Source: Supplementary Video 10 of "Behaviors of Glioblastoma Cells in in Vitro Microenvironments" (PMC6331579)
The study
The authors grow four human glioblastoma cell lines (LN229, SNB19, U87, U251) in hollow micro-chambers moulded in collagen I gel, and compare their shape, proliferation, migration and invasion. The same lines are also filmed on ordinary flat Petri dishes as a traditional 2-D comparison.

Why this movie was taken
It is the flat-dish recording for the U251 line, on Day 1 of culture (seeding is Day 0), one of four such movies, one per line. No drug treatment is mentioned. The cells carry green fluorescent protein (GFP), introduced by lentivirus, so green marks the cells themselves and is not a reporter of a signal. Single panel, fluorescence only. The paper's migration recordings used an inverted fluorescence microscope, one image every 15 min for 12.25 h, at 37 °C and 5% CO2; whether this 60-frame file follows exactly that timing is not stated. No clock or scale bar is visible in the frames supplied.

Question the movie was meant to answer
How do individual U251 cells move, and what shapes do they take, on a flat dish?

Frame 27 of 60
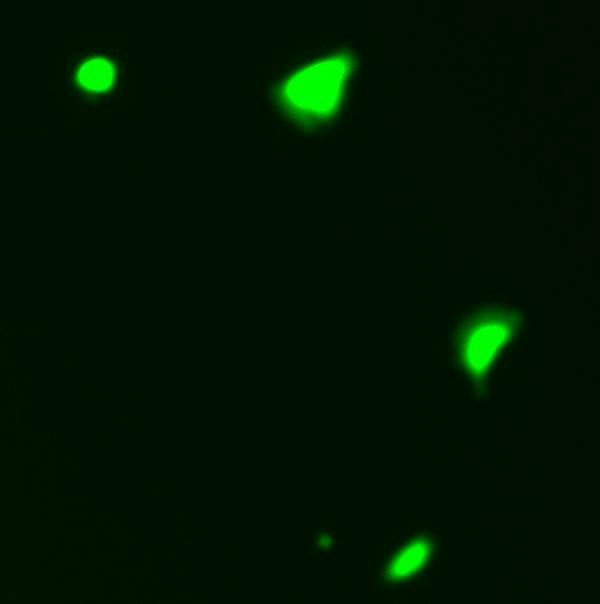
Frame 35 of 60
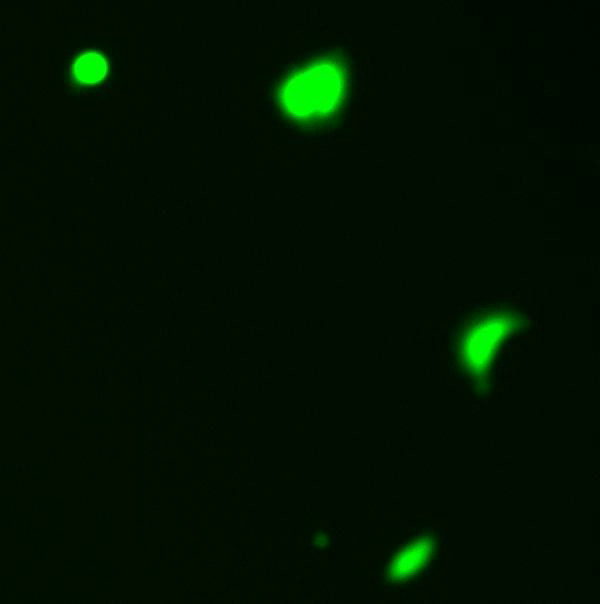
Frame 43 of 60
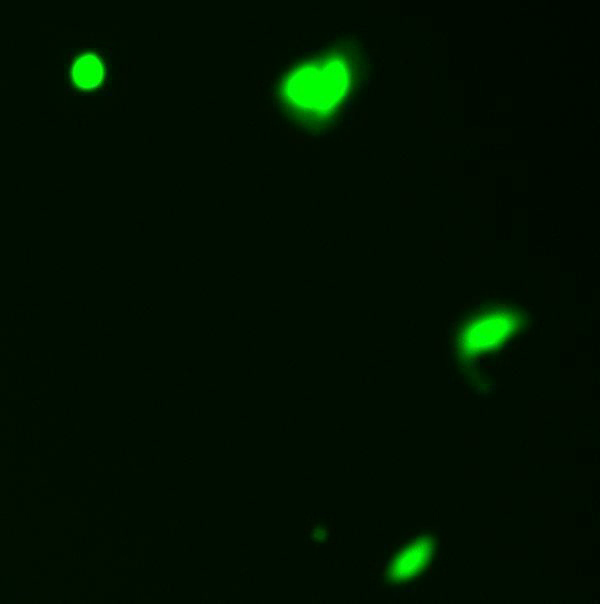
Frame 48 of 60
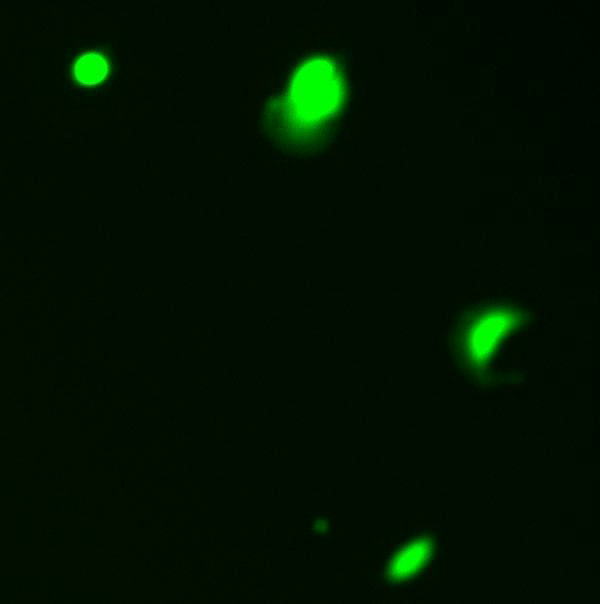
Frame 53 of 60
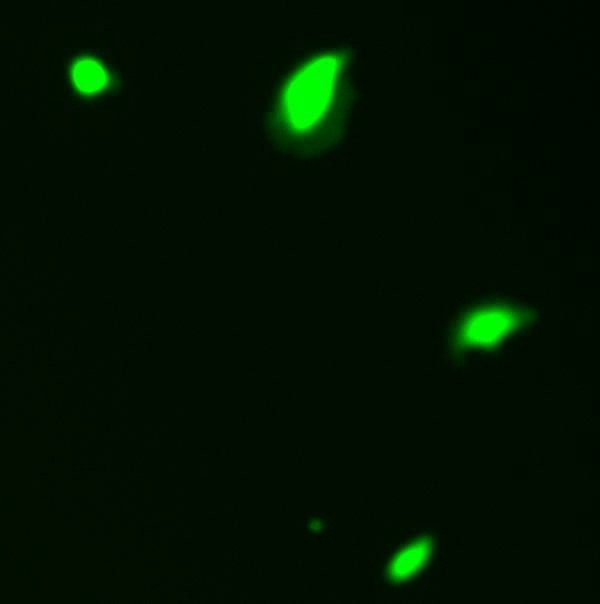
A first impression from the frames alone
A cell stays mostly rounded for about 30 frames, keeps making short-lived lobes, then respreads without dividing. Frames: after its collapse at about frames 9-11 and a failed lobe at 24-26, the cell is nearly circular by 27. Faint lobes appear on changing sides (below at 34, toward the angular cell at 46, below at 51, beside at 53), and a longer-lived skirt appears from about 56 to 60. No daughters are seen. Knowledge: mitotic rounding normally ends in cleavage, and loss of adhesion or high cortical contractility can round interphase cells. Inference: this may be a reversible, weakly adherent, contractile state, and its exit may depend on when a lobe can hold the dish. Stress, mitotic arrest with slippage, or light damage could look the same.

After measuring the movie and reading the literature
A tumour cell stays round and keeps bulging
One of four glioblastoma cells filmed on a dish pulled in its edges, stayed a round ball for about 28 images while putting out brief bulges, and had begun to widen again, without dividing, when the film ended.

One of four U251 cells in this film rounds up and stays round. It comes into view spread, with a thin ruffling margin, and draws in to about half its footprint between frames 8 and 11, while none of its three neighbours does. It is compact from frame 10, makes large lobes at 23-26, and from 27 to 55 is a near-circular body (core circularity 0.87-0.94) that puts out short lobes, mainly on its lower side. Frame 40 is blank, leaving 28 images. From 54 a lower lobe lasts and grows to the end. No daughters appear.

The claim of respreading needs narrowing. At frame 60 the footprint is 2,893 px, only a little more than the 2,762 px at frame 26, just before the cell rounded up again, and below the roughly 3,870 px seen at first. Widening has begun; recovery is not shown.

DNA, adhesion, myosin, viability and light dose were not tested, and these movies cannot test them. The nearest control for division is the LN229 dish film, where four round discs all split, and the two with visible onset are round for 2-4 frames. That makes ordinary division unlikely here. Slippage from a long mitosis remains possible: no U251 division is available, LN229 cells bleb during and after cleavage, and one LN229 cell seems to bleb shortly before dividing. A second LN229 cell stays compact and lobed for about 20 frames without dividing, but is less round.

The best reading, about 65%, is a living, loosely attached cell in a non-mitotic, blebbing round state. Loose attachment and contractility are inferred. Stress from light or handling may have set it off: collapse falls while field position and focus are still settling, although no neighbour rounds. GFP totals dip, then recover, but saturation weakens that as evidence of life.

The paper does not report this in its text or in the dish figures I viewed, S3 and S6; S5, population proliferation on dishes, was judged from its caption only. The biology is of a known kind. Dynamic blebbing that delays attachment is described in stem cells (PMC6414319), spontaneous reversible detachment in carcinoma lines (PMC8124513), and rounding after adhesion loss in interphase cells (PMC10165398). What is left is one glioma cell holding such a state for a long time, about seven hours only if frames are 15 min apart, which is not stated for this file. The idea that lobe persistence decides the exit rests on one event and is weakened by the equally large lobe that failed at 23-26.

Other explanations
1. Prolonged mitosis with slippage or failed cleavage (about 15%). For: near-circular core for many frames and exit as one cell. Against: lobes throughout, interrupted entry over frames 10-26, and length. Not excluded, since DNA is not visible.
2. Light, temperature or handling stress as trigger (about 40% as a contributor; compatible with the best reading). For: collapse falls in the early period when position and focus are settling (frames 1-15, three neighbours shift 12-23 px), and GFP-range light can slow motile cells (PMC8718804). Against: 3 of 3 neighbours do not round. Their measured areas rise (angular +82%, right +28%, low +19% from frames 5-8 to 56-60), but blur may explain the smaller rises. No low-light control.
3. Dying cell (about 5-8%). For: measured GFP total falls from about 293 thousand at frame 10 to 225 at 41. Against: it is 344 at 60, and the footprint grows. Saturation makes totals unreliable; there is no death dye.
4. Focus or threshold artefact (under 3%). Against: neighbours' areas do not follow.
5. A different cell taking its place (under 3%). Against: continuous frame-to-frame position, although the cell enters across the border in frames 1-8.

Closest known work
Nearest opened: PMC6414319 (first part). Freshly plated human embryonic stem cells show dynamic, non-apoptotic blebbing that hinders attachment; laminin-integrin-FAK signalling stops it. Same: viable, rounded blebbing state before attachment. Differs: stem cells just after plating, not a glioma cell that had been spread. Left as new: one glioma example and its long duration.
PMC8124513 (opened in passages): SW620, C33a and HeLa lines release viable rounded cells that reattach; most arise at or just after division. Differs: those cells float; this one stays in place and no division is seen.
PMC10165398 (opened in passages): partial loss of adhesion drives actomyosin-dependent rounding in interphase; cells can respread. Differs: HeLa cells with Accutase, conditions chosen to avoid blebbing.
PMC8718804 (opened in passages): blue light lowers PC3 motility; rounding to cytokinesis 60 and 115 min in two examples.
Abstract only: PMC4328143, reversible contractility-driven stable-bleb state; PMC10778383, mixed blebbing and non-blebbing HT1080 cells.

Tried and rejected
Focus or threshold artefact: rejected because neighbours do not follow. Duplicate frames: none; one blank, 40. Whole-field collapse: 0 of 3 neighbours. Evenly changing lobe sides: not favoured; a downward bias, with non-independent frames. Contact with the angular cell as cue for the last lobe: not supported, as it points down, not right. Lobe persistence as the exit rule: not supported, because the large lobe at 23-26 failed. Completed respreading: not shown. First measurement run stopped at blank frame 40 and was redone. Glioma searches gave no matching report, which is weak evidence of absence.

